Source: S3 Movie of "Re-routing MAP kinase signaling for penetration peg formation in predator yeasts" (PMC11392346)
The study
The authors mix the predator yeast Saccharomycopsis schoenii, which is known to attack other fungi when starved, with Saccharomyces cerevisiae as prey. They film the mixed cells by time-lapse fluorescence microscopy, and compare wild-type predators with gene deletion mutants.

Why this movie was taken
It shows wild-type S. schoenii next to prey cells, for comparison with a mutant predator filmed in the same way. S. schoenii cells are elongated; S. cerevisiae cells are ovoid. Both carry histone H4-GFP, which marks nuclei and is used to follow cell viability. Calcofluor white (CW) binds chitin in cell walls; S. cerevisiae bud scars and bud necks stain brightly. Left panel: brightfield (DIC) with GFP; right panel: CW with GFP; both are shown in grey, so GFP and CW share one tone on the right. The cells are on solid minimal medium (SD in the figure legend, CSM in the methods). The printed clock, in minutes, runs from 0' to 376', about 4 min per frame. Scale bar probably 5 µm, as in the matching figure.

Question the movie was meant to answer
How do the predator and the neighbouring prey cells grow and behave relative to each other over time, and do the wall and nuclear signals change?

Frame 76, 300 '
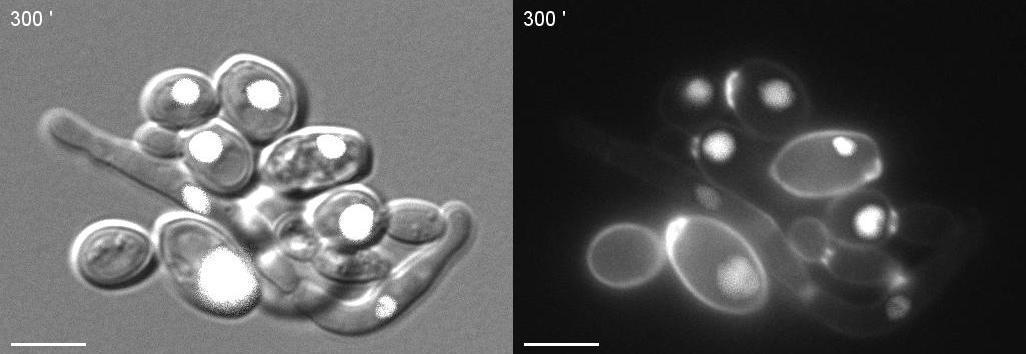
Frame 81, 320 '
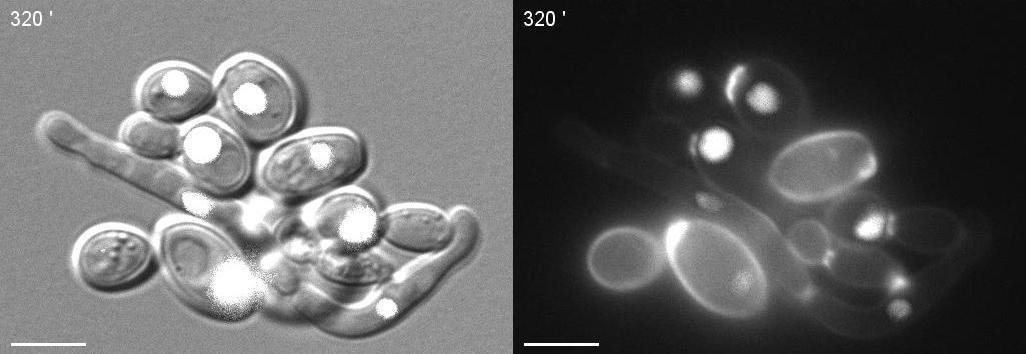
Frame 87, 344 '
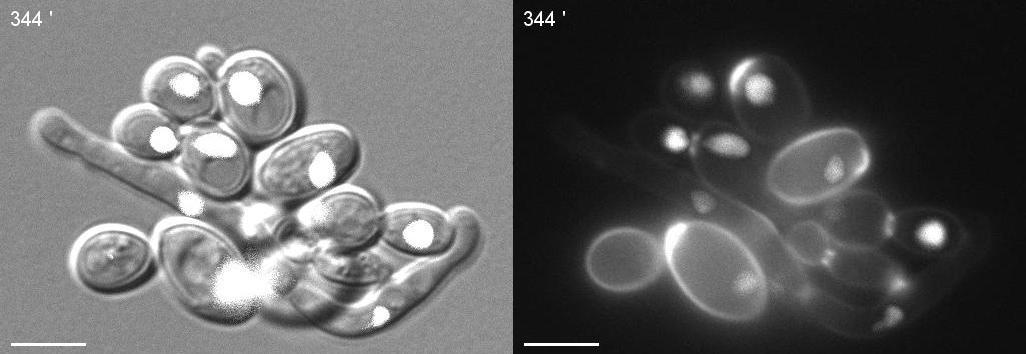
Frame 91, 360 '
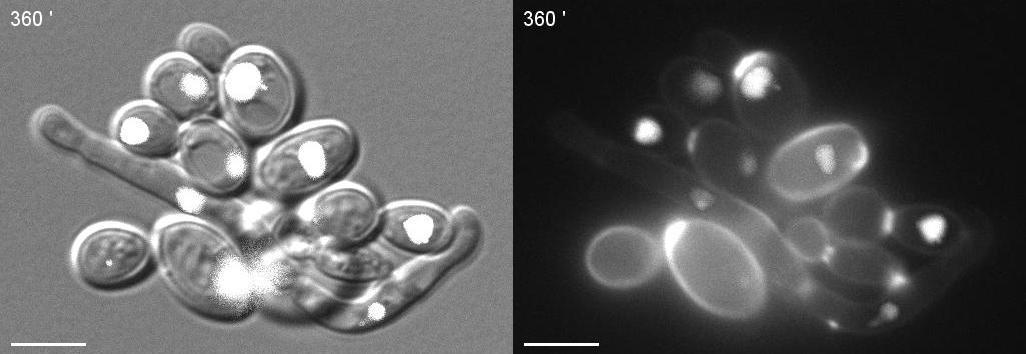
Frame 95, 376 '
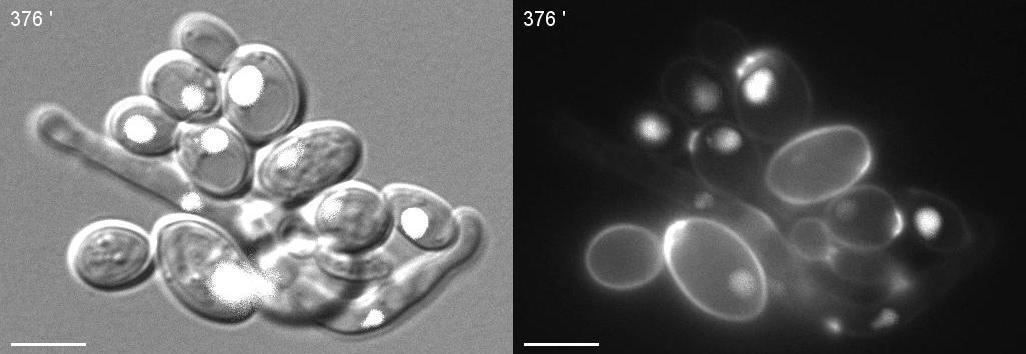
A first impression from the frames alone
The same tip hooks a second prey for over an hour without chitin deposition or killing. Seen: the tip is bent against the enlarging bud by 288-300' and holds it until 376'. No chitin spot forms there, and the bud receives a nucleus by about 336' while inside the hook. The first hook led to a chitin spot and death within a much shorter time. Inference: hooking and penetration may be separate steps, with the second gated by feeding state, cell-cycle stage, contact geometry or the properties of a young bud wall. The enlarging bud may also simply have pushed into the tip.

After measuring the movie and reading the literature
Predator tip holds second prey without attacking
In one filmed case, the front of a predator yeast that had already made one kill lay curled against a neighbour's growing bud for about 96 minutes without building an attack peg or harming it, and part of the curl looks like the bud pushing the predator aside.

First, what is untested. This is one contact in one predator, cut off by the end of the film. Whether feeding, cell cycle or prey age explains it needs many scored contacts and cannot be tested here.

Predator yeasts kill by pressing a chitin-rich peg through the prey wall. In this movie the predator does so once: a peg appears at 72-76' and the prey nucleus is gone by 92-96'. The front then grows on and is cut off by a septum at about 204-212', so the "same tip" now belongs to a separate cell.

By 280' a neighbour's new bud touches this tip, and they stay together to 376'. No attack follows. The wall signal at the contact never exceeds 48 grey levels; the first contact read up to 45 before its peg and 176 to saturation after it. A dim dot, 5-9 levels above bud wall, fits overlapping walls, though weak chitin is not excluded. The bud receives its nucleus at 332-336' and stays bright.

The hook is probably not all active. After contact the tip top climbs only 8.5 px to 308' and then nearly stops. The predator's outer edge moves outward about 13 px together with the bud boundary, its width roughly constant. That suggests pushing by the bud but does not prove it; growth was not zero, and slight curvature existed before contact.

How unusual is it? Of five wild-type tip contacts followed, four led to a kill within about 45 min. That favours some hold on the attack. But the count for side contacts speaks against a special state: in S2, prey touching predators from the start were attacked or died only after about 168' or 268', and in S3 several flank neighbours live throughout. Delay is therefore as good an explanation as predator state. A protected bud is unlikely, since one S2 bud was killed soon after receiving its nucleus. A nuclear tail and a distant new spot at 356-360' hint at a new cell cycle, with ownership unclear.

The paper shows this movie only to 100' (Fig 4A); Figs 1-3 do not show the event. It already reports that Sskil1 cells sense prey harmlessly, and S4 shows such a curled tip. What remains new is one wild-type example after a meal, not found in the passages read. It is an accurate observation of modest interest: a reason to score second contacts, not evidence for satiation.

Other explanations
1. Delayed attack cut off by the film's end (0.4, raised after). FOR: in S2 prey touching predators from 0' were marked as attacked by the authors only at 168', and another died only at about 268-276'; in the 20 h assay almost all wild-type contacts end in prey death. AGAINST: those long waits were side contacts; 4 of 4 other tip contacts led to a kill within about 45 min.

2. Young bud cannot be attacked (0.1). AGAINST: in S2 a bud dies by about 264' after receiving its nucleus at about 240', 1 of 1. FOR: the present bud was smaller at first touch and received its nucleus only 40 min before the end.

3. Active thigmotropic curling with attack separately gated (0.25, can coexist). FOR: Sskil1 tip curls round a bud without harm; slight curve by 272'. AGAINST: co-movement with the bud.

4. Peg missed through focus or display scaling (0.07). FOR: S2 pegs are dim, and there is a dim dot here. AGAINST: old peg bright in the same frames, prey nucleus bright.

5. Predator committed to its own division elsewhere (0.25, part of predator state). FOR: nuclear tail, distant spot. AGAINST: another cell overlaps there; no completed division seen.

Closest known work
Nearest: PMC11392346 (source, opened). Same: harmless tip engagement without penetration, in Sskil1. Left as new: one wild-type example after a kill, without a tested cause.

PMC6508603 (passages): contact-dependent killing of H4-GFP S. cerevisiae; no failed wild-type contact in passages found.

PMC6175896 (passages): attack of C. auris upon contact; no failed second contact in passages found.

PMC12857228 (passages): prey preference and wall resistance at population level.

PMC13608737 (passages): review; sensing and contact precede attack; nothing on feeding state after a kill in passages found.

PMC4371639 (not opened; search listing): contact-steered hyphal tips in Candida albicans.

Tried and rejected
A moving maximum at the first contact caught the prey nucleus; replaced by a fixed window. Some late bud-wall angles caught the nucleus or other walls and were not used. Right-edge values at 364-372' are noisy; the kymograph was run to check them, and its edge finder is unreliable before 280' because of focus and the tip not yet reaching that row. The faint dot as a small peg was judged unlikely, not excluded. Arc-length tracing was not done. The new spot at 356-360' could not be assigned to a cell.

